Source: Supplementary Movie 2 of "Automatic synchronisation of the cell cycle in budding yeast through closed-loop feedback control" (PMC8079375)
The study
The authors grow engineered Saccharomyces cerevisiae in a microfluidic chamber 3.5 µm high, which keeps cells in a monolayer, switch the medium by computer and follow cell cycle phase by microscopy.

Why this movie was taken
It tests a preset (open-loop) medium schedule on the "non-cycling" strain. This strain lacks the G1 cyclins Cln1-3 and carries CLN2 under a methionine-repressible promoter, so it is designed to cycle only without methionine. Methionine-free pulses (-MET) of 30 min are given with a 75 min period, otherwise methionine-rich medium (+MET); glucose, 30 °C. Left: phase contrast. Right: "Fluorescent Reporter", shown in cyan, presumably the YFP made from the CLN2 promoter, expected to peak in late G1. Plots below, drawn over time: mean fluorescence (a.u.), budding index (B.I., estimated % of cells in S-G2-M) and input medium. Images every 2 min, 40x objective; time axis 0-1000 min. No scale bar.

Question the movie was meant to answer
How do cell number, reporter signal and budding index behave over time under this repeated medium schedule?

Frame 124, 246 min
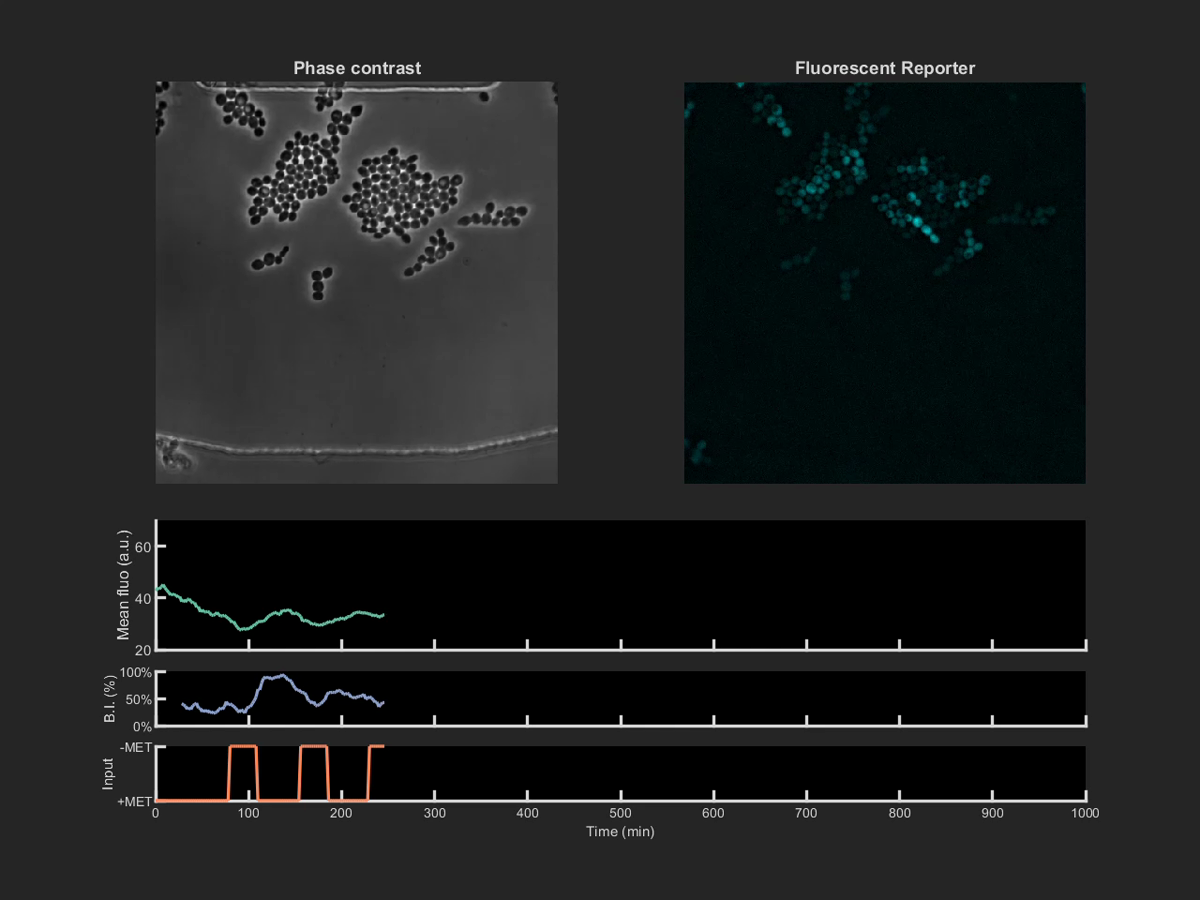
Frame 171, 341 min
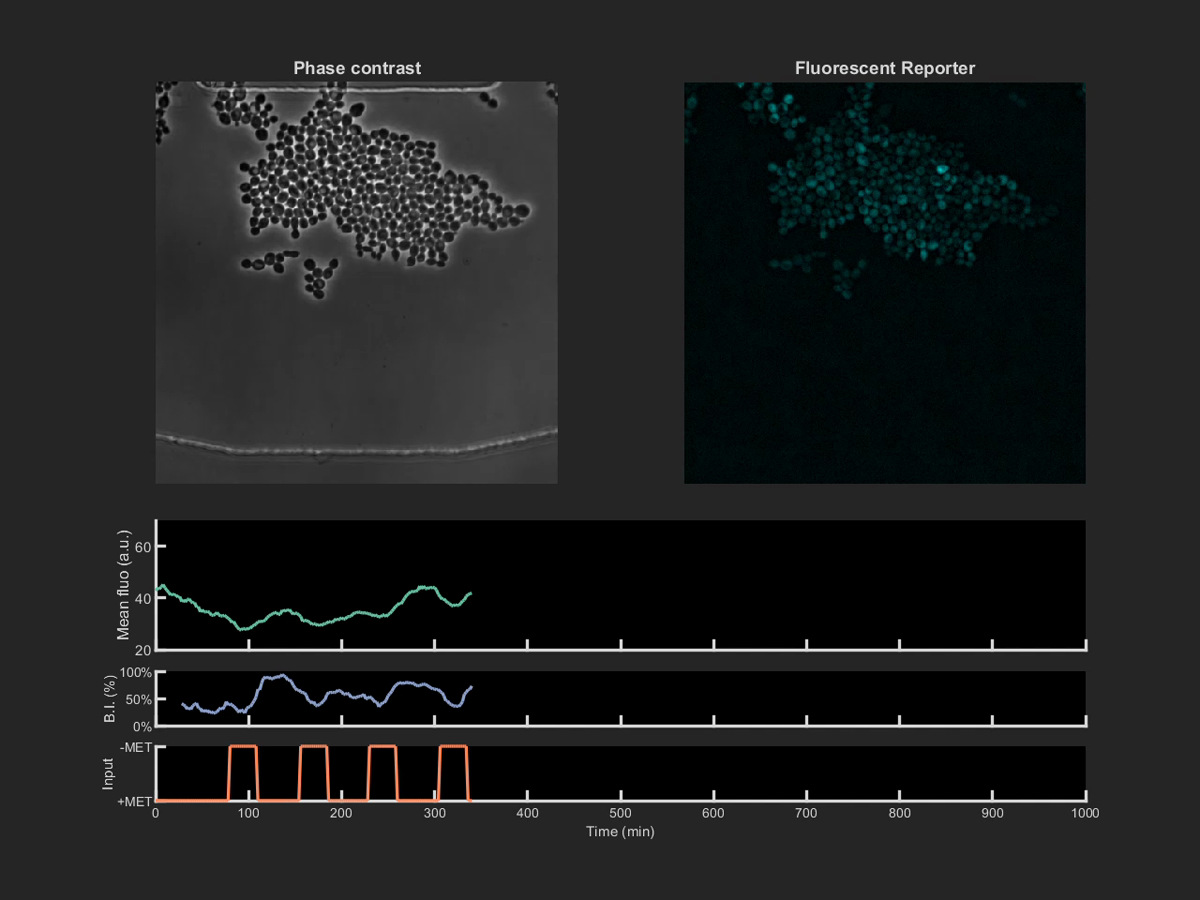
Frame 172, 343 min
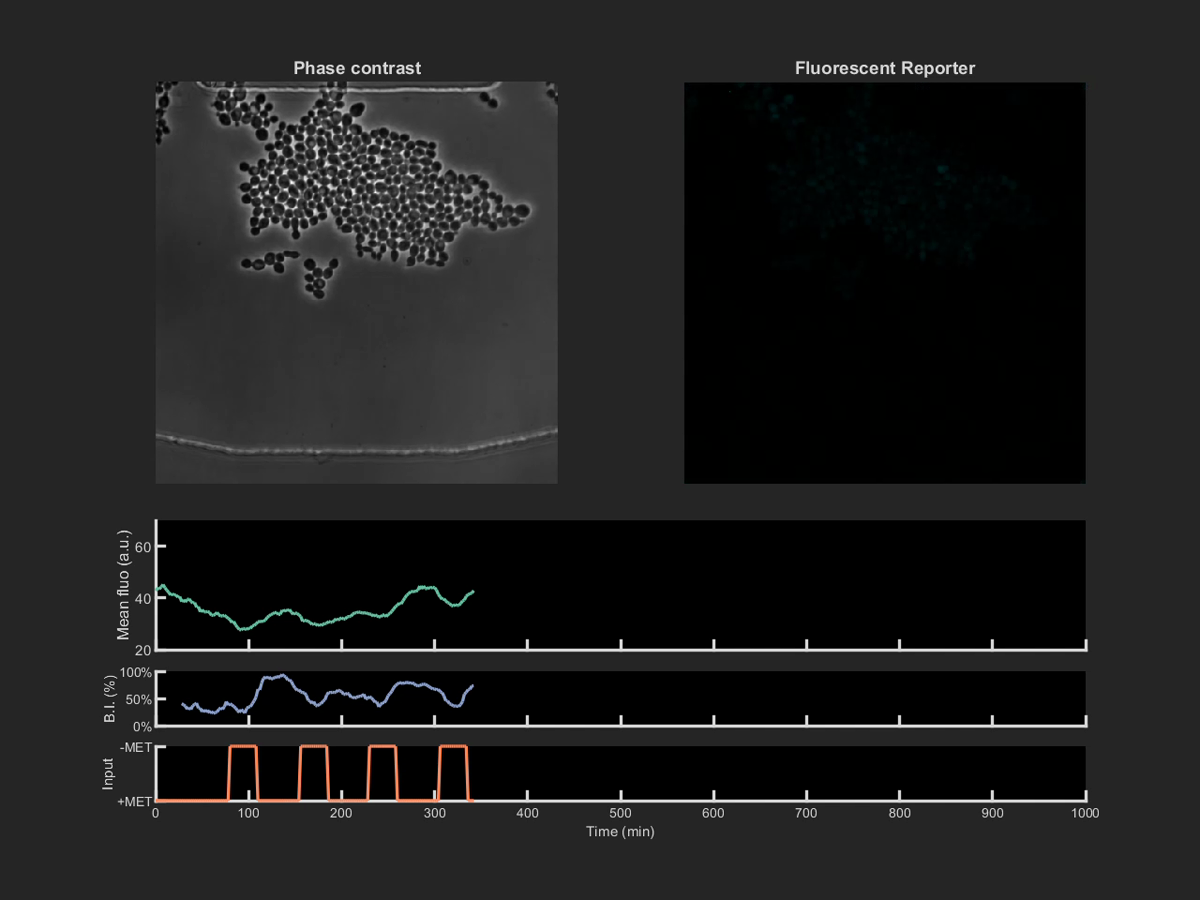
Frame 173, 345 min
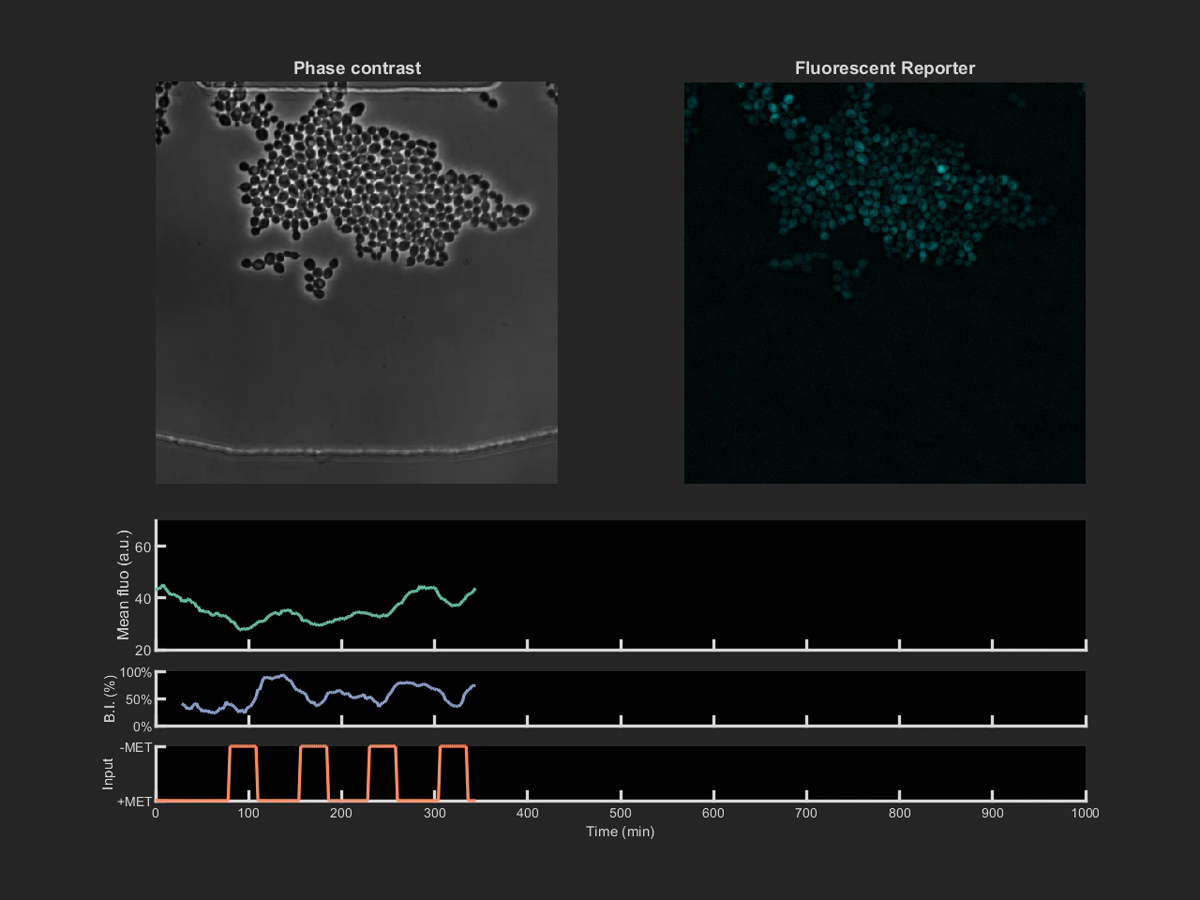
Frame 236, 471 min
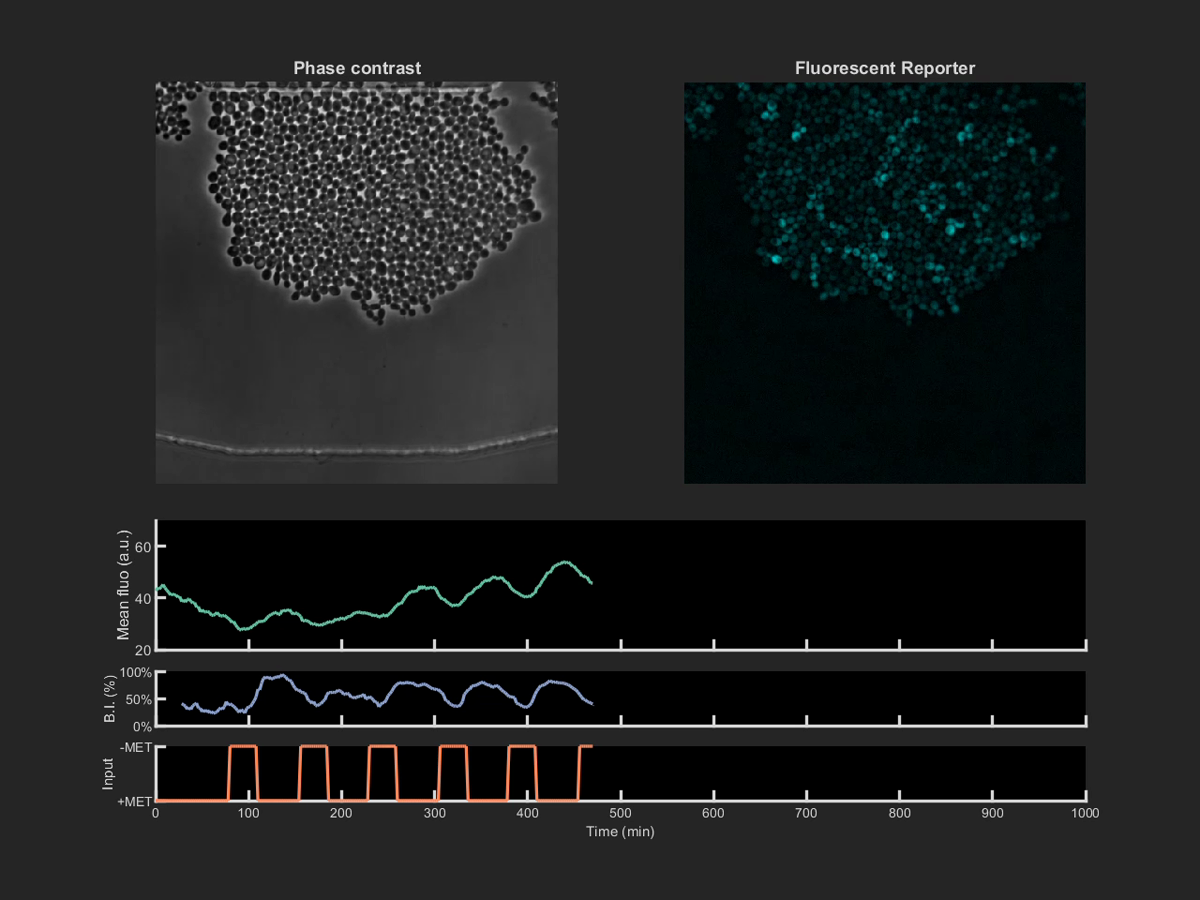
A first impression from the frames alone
Visible cells multiply only about 1.5-fold per 75 min pulse, so the rhythm may hide cells that skip pulses. Seen: by my counts, visible cells rise about 1.6-fold from 246 to 341 min and roughly double from 341 to 471 min. That is about 1.45-1.5-fold per 75 min. A population fully locked one-to-one should double each period. The budding index swings only between roughly 35-41% and 76-82%. This weakens my earlier statement that most cells complete about one round per pulse. Inference: the 75 min rhythm could be a fractional lock, in which each pulse recruits only part of the population and the rest, perhaps newborn daughters or late dividers, wait for the next pulse. Population budding index alone cannot tell one-to-one entrainment from alternating cohorts. Caveat: the sheet touches the edge of view, so some growth is hidden.

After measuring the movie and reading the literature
Some yeast skip every other 75-minute pulse
The yeast population keeps a 75-minute rhythm, but some cells visibly skip a pulse (6 of 8 early-budding cells followed by eye skipped the second one), in line with numbers rising only about 1.5-fold per pulse, as they do without pulses.

Limits first. No second 75 min movie exists, mothers and daughters were not separated in the dense sheet, tracks there were not verified by eye over hours, and the cause was not tested.

These yeast lack Cln1-3 and should bud only when methionine is withdrawn and CLN2 switches on. The first reader saw about 1.5-fold multiplication per 75 min pulse and asked whether cells skip pulses. The count holds, and skipping is visible.

Automated counts give 171, 287 and 564 cells at 246, 341 and 471 min: 1.51- and 1.48-fold per 75 min. Colony area gives about 1.4. Low multiplication alone does not show failed locking: constant -MET cells multiply 1.43-fold per 75 min and 150 min pulses give 1.40, though windows vary. Growth appears to set the pace; a pulse every 75 min outruns it, so some skipping is expected.

Of 12 founders in five isolated groups, 8 budded promptly after pulse 1. Six of 8 started no bud after pulse 2; four of the six clearly budded after pulse 3, one is ambiguous and one was lost. The two largest founders, and one newborn daughter, did answer pulse 2. One colony went 2/2, 0/4, 4/4, 1/8 over pulses 1-4. This fits the weak second bump in the plotted reporter and budding index.

In the later sheet, single-cell reporter intervals (n=527) group near 70-90 and 130-155 min. Unforced cells (n=580) group near 90, and 150 min pulses (n=94) near 145. Long intervals are 0.46 of the total (CI 0.42-0.50), against 0.27 unforced and 0.28 when unforced traces are multiplied by the 75 min mean. The 27% in cells with no pulse to skip shows that missed peaks inflate this, so only the excess counts. Shares shift strongly with threshold, overall peak rate equals that of unforced cells, and autocorrelation showed no 150 min return. Single and double intervals mix within tracks.

Possible mechanism, untested: cells bud 30-45 min after pulse onset, are still budded when the next pulse passes, then wait in G1.

The paper calls the population synchronised and plots sub-doubling steps and R = 0.38, but I found no statement of skipping in the text or keyword-searched supplements; Supplementary Fig. 4 was not viewed. Skipping under CLN2 pulses, and cycle number that does not depend on pulse period, are described in PMC4016136, citing Charvin 2009. This is a new case of a known behaviour: a sharp population rhythm need not mean one bud per pulse.

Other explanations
1) All cells one-to-one, with the shortfall due to cells leaving or uncounted buds (5%): against, founders in open view skipped pulse 2 with nothing leaving, and area agrees. 2) Only newborn daughters skip (15%): against, A1, A2, D1 and D2 had already budded and still started no bud after pulse 2, and C4's daughter did bud. For, large cells kept up; mothers and daughters were not separated in the sheet. 3) A non-dividing subpopulation with the rest one-to-one (10%): for, E2 stayed unbudded through pulses 3-4; against, tracks mix single and double intervals (SD 51, DS 74, SS 59, DD 29; 12 of 167 all double, 29 of 167 all single). 4) Two fixed alternating cohorts (10%): for, colony A; against, intervals mix within tracks. 5) The second mode in the sheet is a tracking or peak-calling artefact (15%): for, threshold dependence and the 27% in -MET; against, the same code on -MET, surrogate and 150 min movies does not give two modes. The founder result does not depend on it. (Rivals overlap, so the figures do not sum to one.)

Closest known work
PMC4016136 (opened), Oguz et al. 2014, a model of MET3-CLN2 pulses in a cln3 strain compared with Charvin, Cross and Siggia 2009. It says slow cells may skip a pulse (citing Charvin), simulates daughters skipping 69 min pulses, says cycle number stays about the same at every forcing period and that Charvin reports mass doubling and cycle time stay in balance, and predicts bimodal G1 in small-born cells under frequent pulses. Same: skipping when pulses outrun the cell. Left as new: the case in a strain that needs pulses to bud, growth doubling about 140 min rather than 84, already-budded cells (not only daughters) skipping, and a two-mode reporter interval in this dataset. Charvin 2009 was not found by search and not opened, so it may already hold part of this. PMC2194624 (not opened): the microfluidic device. PMC8079375: source paper, opened.

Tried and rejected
Autocorrelation of median-normalised YFP did not support a 150 min rhythm in the main movie: trough near 66 min, AC -0.27 at 75 and -0.19 at 150, no clear return. Dividing by the median removes the shared rhythm, so it is a weak test, but it is not evidence for the reading. First plot digitisation used wrong rows, redone. Threshold scan, 55-95 against 125-165 min: from 348/177 (low prominence) to 16/51 (high); the long group persists, the shares do not. The 50-66% of tracks with a reporter peak at a given population peak has no unforced control and depends on the threshold, so it is not used as a response rate. In the 150 min movie peaks are locked to the rhythm only after multiplying by the mean trace (R150 0.51 against 0.06), so it is a weak positive control. In the main movie R75 is 0.42 with and 0.28 without the mean; the surrogate gives 0.33, so phase locking of peaks is not used as evidence. Area growth in -MET varies from x1.27 to x1.48 per 75 min by window, so 'same growth' holds only to that precision.

